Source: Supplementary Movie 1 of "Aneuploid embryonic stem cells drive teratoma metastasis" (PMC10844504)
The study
The authors compare mouse embryonic stem cell lines carrying one or two extra chromosomes with the matching diploid line, and test how the cells behave in culture and in teratomas grown in immunodeficient mice.

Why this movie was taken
It belongs to a live-imaging check of chromosome behaviour in mitosis in the injected cell lines. The cells are Ts11 mouse embryonic stem cells (trisomic for chromosome 11), untreated, grown on a Matrigel-coated glass-base dish. They carry a histone 2B-mCherry reporter (red), which labels chromatin. There is a single fluorescence panel with black side borders. The methods give one image every 2 min for this line; no clock is visible in the frames supplied, and it is not stated whether the movie keeps every image. There are 46 frames. Scale bar 5 µm.

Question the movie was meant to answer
How do the chromosomes of a Ts11 cell behave during mitosis, and are there any visible segregation errors?

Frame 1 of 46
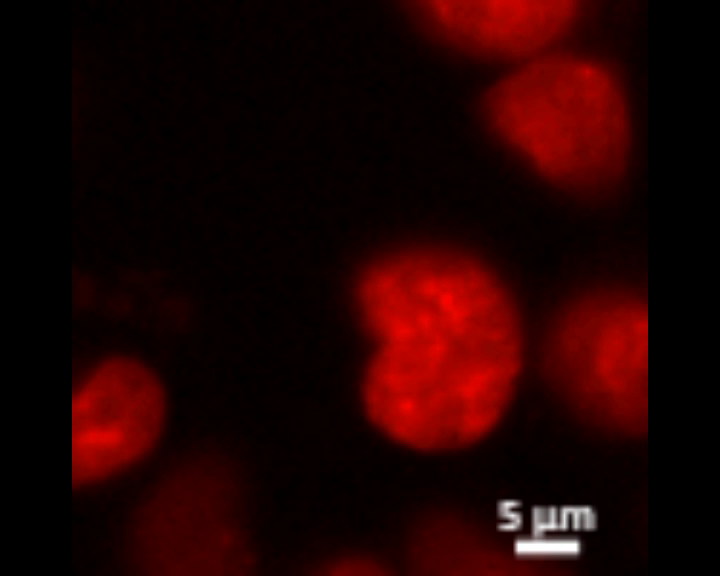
These are mouse embryonic stem cells carrying a third copy of chromosome 11, so each should bring 41 chromosomes into mitosis instead of 40. H2B-mCherry is built into nucleosomes, so it reports where the DNA is and how tightly it is packed; the spindle, kinetochores, envelope and cell borders are unlabelled and can only be inferred. Normally, condensin compacts the replicated chromosomes, the envelope breaks down, and microtubules capture kinetochores and bring the chromosomes to a plate. The spindle checkpoint delays cohesin cleavage until kinetochores are attached. The movie tests whether the extra chromosome disturbs this, which would show as unaligned chromosomes, laggards, bridges or micronuclei.

The central cell has not yet entered overt mitosis. Its chromatin still fills one smooth-edged nucleus, about 12 by 16 µm, which suggests an intact envelope, and no separate chromosomes can be resolved. The brighter foci are probably chromocentres, the clustered pericentromeric heterochromatin typical of mouse nuclei. The large size and coarse texture would fit G2 or the start of prophase, but one frame cannot establish that. The indentation on one side may be where the centrosome sits, though a simple nuclear fold is equally possible. The neighbours also look interphase, several of them partly out of focus.

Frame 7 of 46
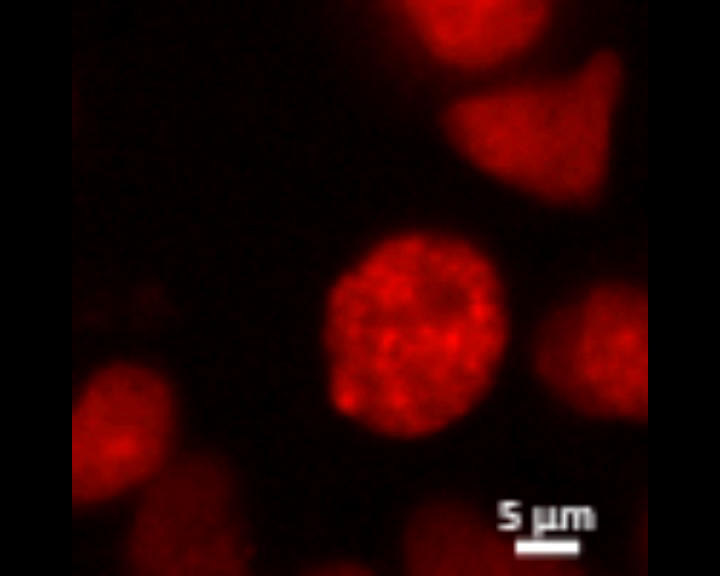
The central cell has smoothed and rounded its nucleus and is probably still in late G2 or only at the threshold of prophase, with the envelope apparently intact. The indentation stays sharp through frame 3, then flattens and is gone by frame 5. The nucleus widens from about 12.5 to 14 µm while its length barely changes, so its profile grows by roughly 9%. Nuclear swelling and release from cytoskeletal pulling as the cell prepares to round could push the fold out, although nuclear rotation could also hide it from this plane. A resident centrosome is therefore no better supported than a simple fold.

The chromatin looks more granular than in frame 1, but most of that gain is there by frame 2, when a neighbouring nucleus sharpens too, so it is largely better focus. From then to frame 7 the texture hardly coarsens, so condensin has not yet visibly compacted the chromosomes, and none is resolved. The H2B-poor pocket now visible is probably a nucleolus, which would also argue against late prophase.

A neighbouring nucleus is drawn into a horned triangle yet stays smooth-textured, so it is probably an interphase nucleus being deformed by its surroundings.

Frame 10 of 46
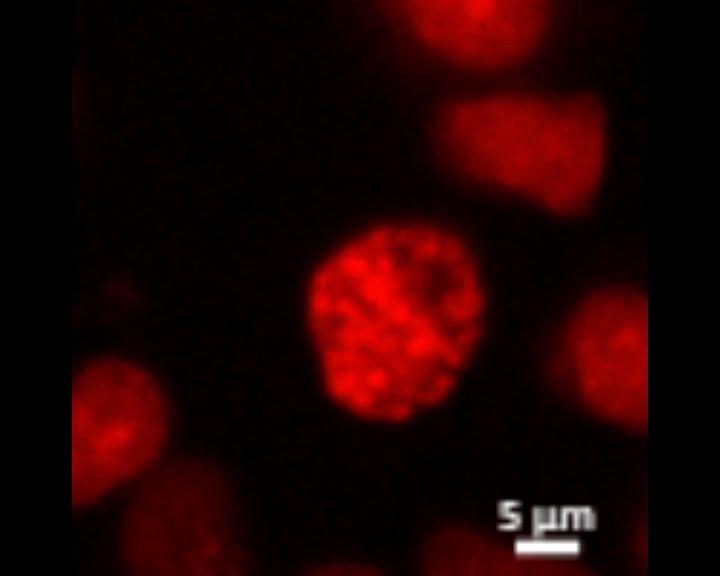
The central cell is now clearly in prophase: condensin is probably drawing the replicated chromatin into compact threads. Between frames 8 and 10 the fine granules give way to coarse, bright, short cords separated by H2B-poor gaps, and the rim becomes beaded, as expected when condensing chromosomes lie against the inner nuclear envelope. The neighbours do not sharpen in step, so focus alone is an unlikely explanation. The nuclear profile shrinks only slightly, from about 172 to 160 µm² since frame 7 (still about 14 by 16 µm), so the DNA is mainly being repacked within the existing outline; HeLa nuclei also lose a little area on entering prophase (PMC10338514).

The chromatin still keeps a closed, rounded outline, suggesting that the envelope has not yet broken down. The H2B-poor pocket persists and deepens; it could be a nucleolus not yet disassembled, or simply space cleared by condensation. Individual chromosomes cannot be counted, so nothing yet bears on the extra chromosome 11.

The neighbouring nucleus loses its horn but stays smooth, consistent with reversible deformation in interphase.

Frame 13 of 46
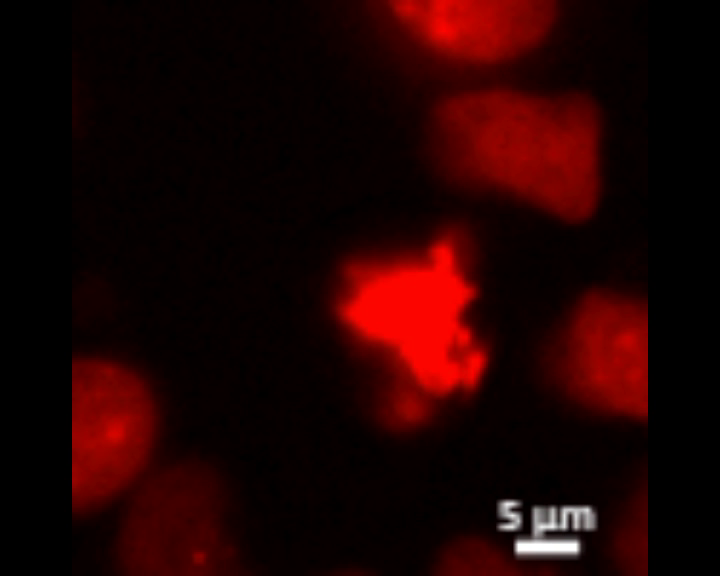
The central cell has broken down its nuclear envelope and entered prometaphase, so spindle microtubules can now reach the kinetochores. At frame 11 the condensed threads still line a smooth, closed rim. By frame 12 that outline is ragged and the chromosomes have gathered into thick clumps, placing breakdown between the two, within about 2 min if every image was kept. The H2B-poor pocket lasts until frame 11 and then cannot be recognised, which fits a nucleolus dispersing at this transition.

By frame 13 most chromatin has drawn into a dense, irregular mass about 11 by 12 µm, with chromosome arms projecting from its edges. Probably motors and growing microtubules are moving captured chromosomes inward, but no flat plate has formed. Saturated signal hides the mass's interior, so chromosomes cannot be counted.

A fainter, blurred patch beside the mass is probably chromatin out of focus, perhaps chromosomes not yet congressed. That is normal this early and not evidence of a segregation error.

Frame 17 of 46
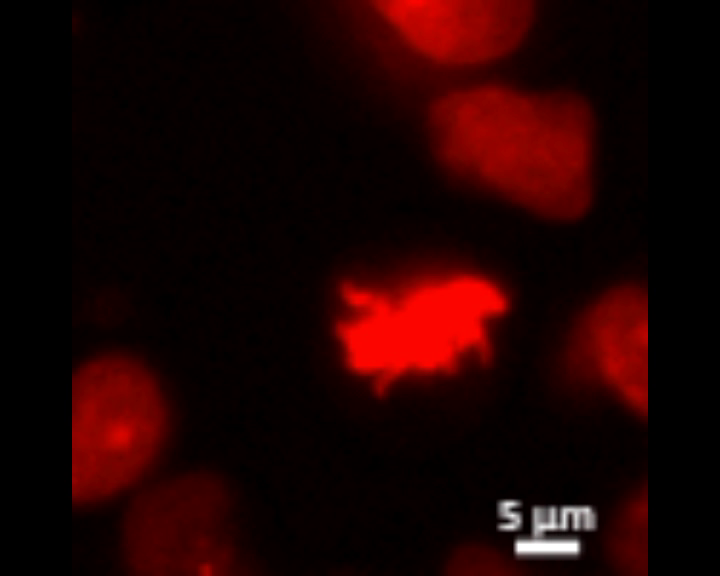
The central cell's chromosomes are congressing, and it has advanced from early to late prometaphase. Between frames 14 and 15 the irregular clump reorganises into an elongated band, by frame 17 about 13 µm long and 6 µm thick. This fits a bipolar spindle, unlabelled here, lying roughly across the band.

Some chromosomes arrive late. At frame 15 a thread about 6 µm long, probably one or two chromosomes, lies clear of one face while a spot hangs off the other. The spot has no separate counterpart at frame 16; the thread then appears shorter and nearer, and by frame 17 it probably corresponds to the chromatin touching the band's end, though one focal plane cannot prove its identity. Capture and motor-driven transport toward the equator, probably involving CENP-E, would explain this.

Arms still project from the band, as expected when telocentric mouse chromosomes align by their kinetochores and leave their long arms free. The blurred patch fades by frame 15, consistent with congression or leaving focus. Late alignment before anaphase is not a segregation error.

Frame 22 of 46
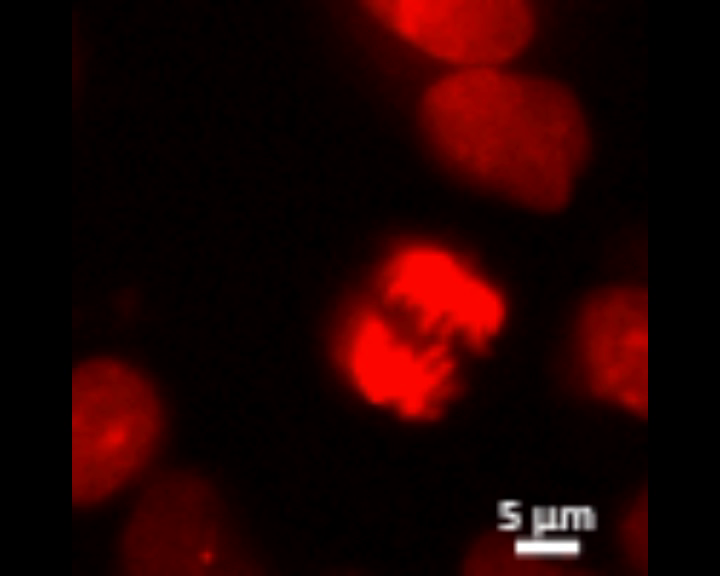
The central cell has completed its metaphase plate and entered anaphase: APC/C-Cdc20 has probably triggered securin and cyclin B1 destruction, freeing separase to cut cohesin. The free thread is no longer separate at frame 18, but a faint lobe of out-of-focus chromatin, about 2-3 µm long, sticks out from the same end of the band, so its chromosome may not have settled yet. By frame 19 the plate is compact, about 13 by 6 µm. It then turns roughly 35° by frame 21, most of it in the last step, probably because cortical dynein pulls on astral microtubules and swings the spindle.

Sister sets first appear apart at frame 22, their centres about 7 µm apart across the turned plate. Envelope breakdown to anaphase therefore took about 20 min if every image was kept, giving no sign of prolonged checkpoint arrest.

Arms trail into the gap, as expected when kinetochores lead telocentric chromosomes poleward. Some opposing tips nearly meet, so a fine bridge cannot be excluded this early. A spot reappears at that same plate end in frames 20-21, right up to anaphase; it is probably an arm or a chromosome at the plate's edge, and it has no separate counterpart now. No isolated laggard is visible in this plane.

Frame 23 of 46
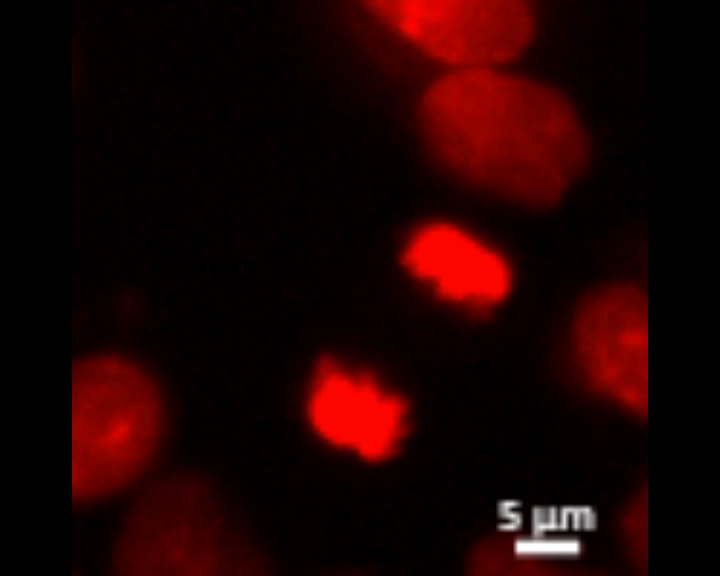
The central cell has pulled its sister chromosome sets fully apart and reached mid-to-late anaphase. Their centres go from about 7 to 14 µm apart along nearly the same axis, roughly 3.5 µm/min if every image was kept. Shortening kinetochore microtubules (anaphase A) and sliding, elongating midzone microtubules (anaphase B) probably both contribute, but their shares cannot be separated without labelled poles. One set shifts about twice as far as the other, perhaps because the whole spindle also drifted.

Each set narrows to about 8 µm across as its chromosomes converge poleward, and the long arms draw in, leaving only short points and one faint wisp on the inner faces. These look like trailing arms, still joined to their sets.

No chromatin spans the roughly 8 µm gap, so the near-touching tips at frame 22 were probably ordinary arms, not a bridge. No laggard is visible in this plane. H2B would not reveal ultrafine DNA bridges, and unequal chromosome numbers cannot be judged in these saturated masses.

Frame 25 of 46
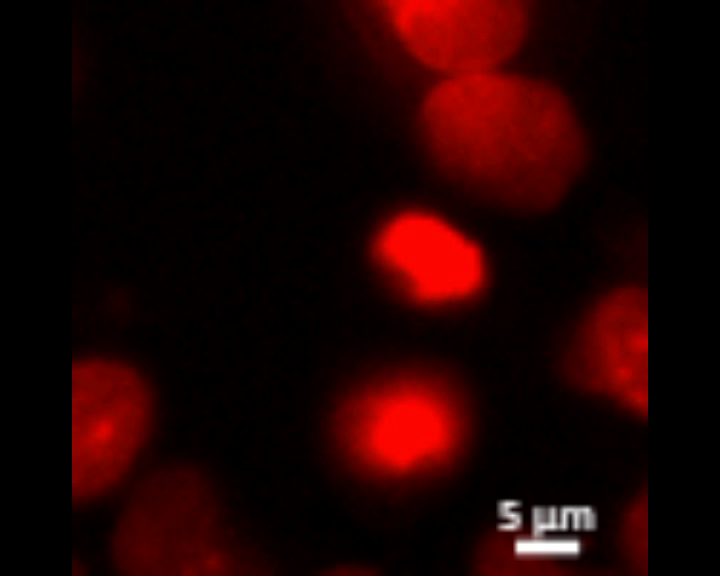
The central cell is finishing anaphase and probably entering telophase, with its daughter chromosome sets packing together. Their centres reach about 16 µm apart at frame 24, only 2 µm farther than at frame 23, so poleward movement and spindle elongation are probably ending, although tilt could hide some of the separation. The trailing points and the wisp largely withdraw by frame 24. Arms shortening and being gathered into each mass would explain this, and it supports reading them as ordinary arms.

The pair's axis turns roughly 25° in total, and the centres appear about 14 µm apart at frame 25. One set blurs there while its sister stays sharper, so that daughter has probably moved out of the focal plane rather than decondensed. Cortical shape change during cytokinesis could swing the daughters, but no furrow is labelled.

The gap is clear of bridges or laggards in this plane, though frame 25's blur weakens that test. Envelope reassembly cannot yet be judged.

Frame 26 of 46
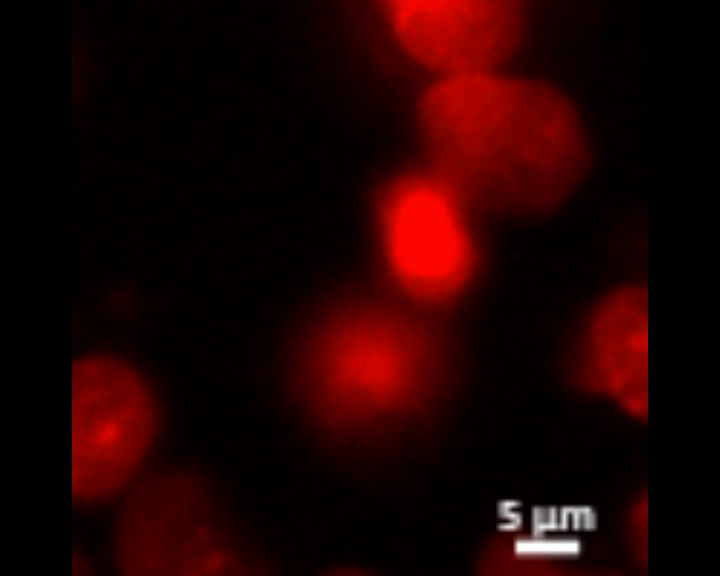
The two daughter chromatin masses are being shifted in depth, probably as the dividing cell tilts or its daughters slide over one another during cytokinesis. One mass spreads into a broad, dim haze while neighbouring nuclei keep their chromocentre-like foci, so that daughter has left the focal plane rather than the whole field defocusing. Decondensation is a poor explanation, since its sister stays compact and saturated. The blurred daughter also travels about 6 µm toward its sister, which moves under 2 µm, so the in-plane separation falls from about 14 to 11 µm. The pair's axis swings back by about 15°, reversing part of its last turn, so the daughters rock rather than rotate steadily. Tilt could explain some of the shortening, though daughters can also move back together as cells respread after division.

The sharper mass has swung its long axis and softened at its edges, with a dimmer margin facing its sister. This is probably part of a tilted chromosome disc lying out of focus, rather than lagging chromatin. No discrete laggard or bridge is visible, but overlapping blur makes this a poor test. Neither envelope reassembly nor a furrow can be judged.

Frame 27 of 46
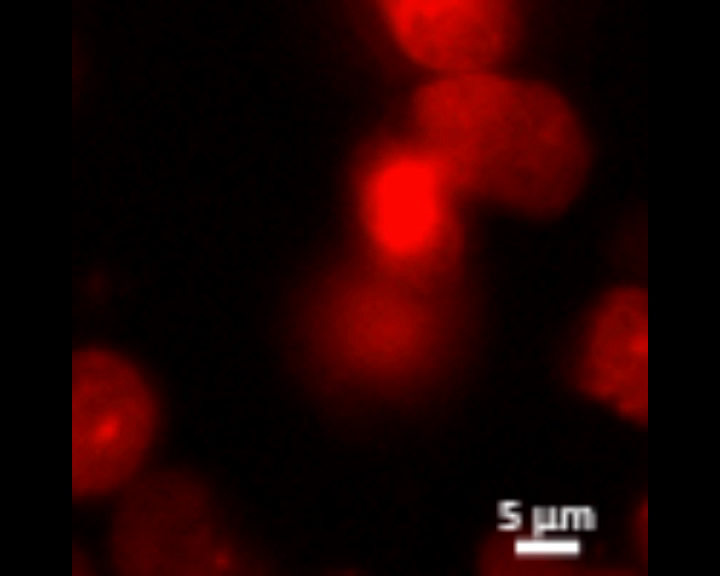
The two daughter cells are still shifting together, and the daughter chromatin already out of focus has probably moved farther from the imaging plane. Both masses travel about 3 µm toward the paired neighbouring nuclei, which barely move, so the dividing pair is being displaced rather than the stage drifting. Cortical contraction during cytokinesis or early respreading could drive this, perhaps with pushing or adhesion from neighbours. The in-plane separation falls from about 11 to 10 µm, while the axis swings 10–15° the opposite way from the previous step. The daughters are therefore still rocking against each other, which fits a contracting, unsettled cortex better than one steady rotation.

The sharper daughter keeps a dense, saturated core, so its chromatin has not visibly decondensed, but its softer halo suggests that it too is leaving focus. A faint shelf now flanks this mass on the side toward its sister. A tilted part of the same chromatin or an out-of-focus neighbour is likely, but left-behind chromatin cannot be excluded. No discrete laggard or bridge is resolved, though this blur could hide one.

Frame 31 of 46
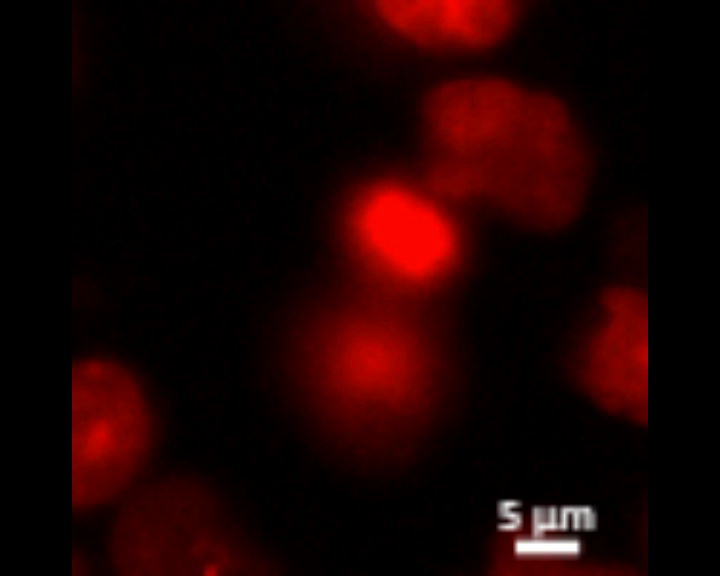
The two daughters are settling, probably in telophase, with their chromatin still densely packed. The sharper mass swings its long axis by about 55°, mostly between frames 28 and 29, and holds its new orientation from frame 30. The pair also backs about 2–3 µm away from the paired neighbouring nuclei, largely reversing its earlier approach, while separation stays near 10 µm. Residual cortical contraction, respreading or jostling by neighbours could turn and shift a daughter this way without any further spindle-driven segregation.

The faint shelf shrinks to a shoulder by frame 28 and a dim corner by frame 29, then merges into a smooth outline. This favours a tilted part of the same chromatin over a left-behind chromosome. No separate laggard, bridge or micronucleus is visible, but the sister remains too blurred to exclude one.

About 18 min after anaphase was first seen, if every image was kept, the sharper mass is still saturated, so early decondensation or envelope reassembly could be hidden. The sister's fluctuating brightness probably reflects changing focus.

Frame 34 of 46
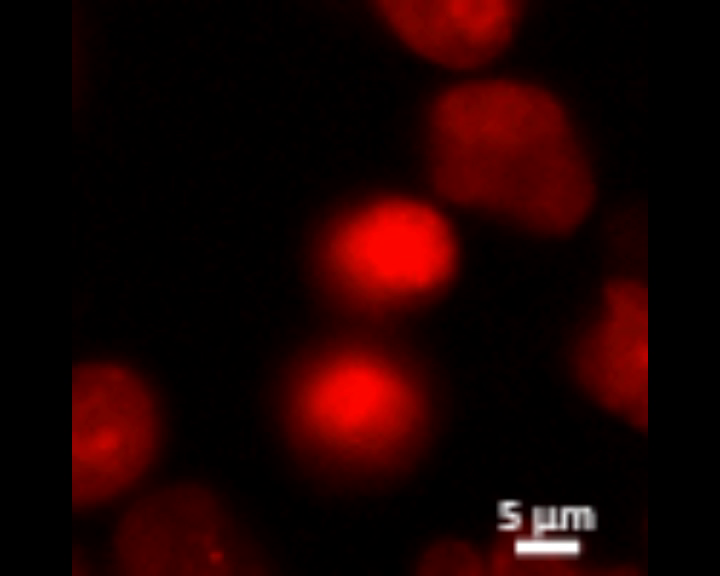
The two daughters are moving apart and settling back toward a common plane, probably as they respread after cytokinesis. The daughter that was out of focus regains a bright, compact core, steadily from frame 31 to 34, supporting the view that its earlier dimness was depth rather than chromatin loss. Its centre moves about 3.5 µm away from its sister's, which shifts about 1.5 µm in the same direction, so separation grows from roughly 10.5 to 12.5 µm.

The sharper mass blurs and becomes rounder at frames 32–33, then lengthens again along a turned axis by frame 34, with a clearer curved edge on one side. Its profile does not grow (about 8.5 by 6.6 µm throughout), so there is no nuclear expansion to see yet. Its saturated core does shrink, which could be the first loosening of the chromatin, but a change of depth or rotation would look the same. About 24 min after anaphase was first seen, if every image was kept, decondensation and envelope reassembly therefore remain inferred.

The adjacent neighbour loses its concave side, perhaps as the daughter's pressure eases. No bridge or separate micronucleus is resolved, but residual blur could hide a small one.

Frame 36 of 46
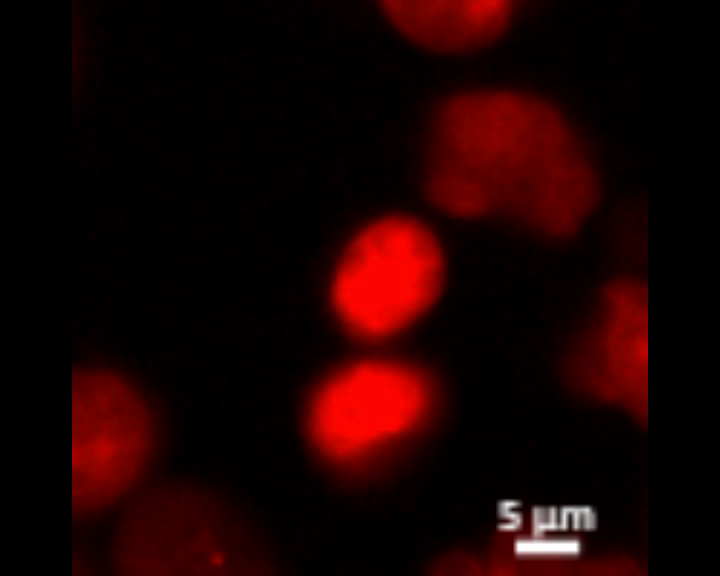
The two daughters are probably rebuilding interphase nuclei: both chromatin masses now have smooth, rounded outlines about 10 µm long, as expected when envelope membrane seals around chromatin that is starting to loosen. The daughter that had stayed sharper shows dimmer patches just inside its rim at frames 35–36, the first internal texture since the sets packed together, and its bright profile grows by about 15% after frame 34. This supports early decondensation and nuclear expansion about 28 min after anaphase was first seen, if every image was kept, though most of both masses is still saturated and refocusing contributes. The other daughter brightens and sharpens mainly because it returns to focus, and its dim skirt, on the side away from its sister, is probably chromatin at another depth.

The daughters also draw back together, from about 12 to 10 µm between centres, so the earlier separation was not lasting respreading. The adjacent neighbour's concavity returns as the daughter moves away, which weakens the pressure explanation.

With both masses sharper, the narrow gap shows no clear bridge and no separate micronucleus, a better test than before, though still limited to this plane.

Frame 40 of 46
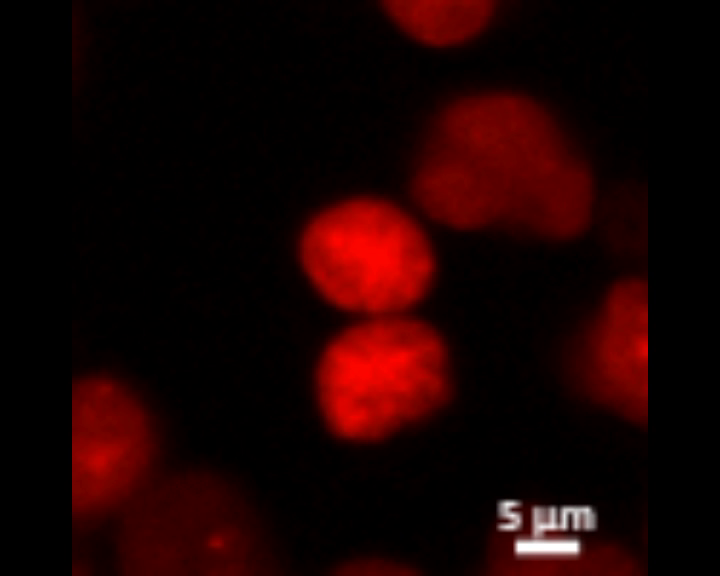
Both daughters are clearly decondensing their chromatin and expanding into early G1-like nuclei, probably as condensin activity falls and import through rebuilt pores swells them. Saturated signal gives way to a mottled network and both profiles grow alike, from about 65 to 74 µm² (roughly 10.5 by 8 to 11 by 9 µm). The two nuclei are nearly in step: one loses most of its saturation at frame 38 and its sister at frame 39, a lag of one image, or about 2 min, and by frame 40, about 36 min after anaphase was first seen if every image was kept, they match. Neighbours do not dim similarly, so bleaching is unlikely. Their summed H2B signals also agree within a few percent in this plane, which argues against a grossly unequal division but could not reveal one chromosome.

One daughter has an indented flank at frame 39 that largely fills with dimmer chromatin by frame 40, suggesting nuclear expansion or rotation, not a separate fragment.

The nuclei separate to nearly 12 µm at frame 37, then close steadily to under 10 µm, probably as the daughters respread against each other. Cell borders are unlabelled, so completed cytokinesis remains inferred. No bridge or micronucleus is resolved in this plane, now a stronger test with both nuclei in focus.

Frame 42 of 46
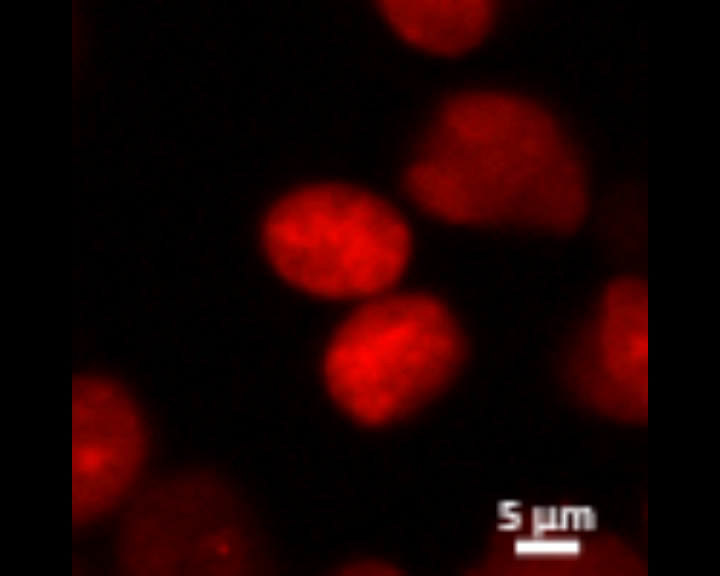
The two daughter nuclei keep decondensing into early G1, about 40 min after anaphase was first seen if every image was kept. The daughter that lost its saturation first lengthens from about 10.7 to 11.6 µm at nearly constant width, and its H2B signal becomes dimmer and more evenly mottled while its summed signal hardly changes. This fits the same chromatin spreading through a larger nucleus, although flattening as the cell respreads could also broaden the profile. Its sister has the same average brightness and nearly the same area, so it is not clearly behind; its brighter streak and wider dim margin are more likely tilt or uneven thickness. Its indented flank smooths out, further supporting nuclear reshaping over a separate fragment.

The pair's axis turns steadily, by nearly 20°, as the daughters slide past each other while staying about 10 µm apart. Respreading and early crawling, probably actomyosin-driven, could do this, so their steady approach has stopped.

No micronucleus or distinct bridge is visible in this plane, but the nuclear edges nearly touch and their blur could hide a thin thread.

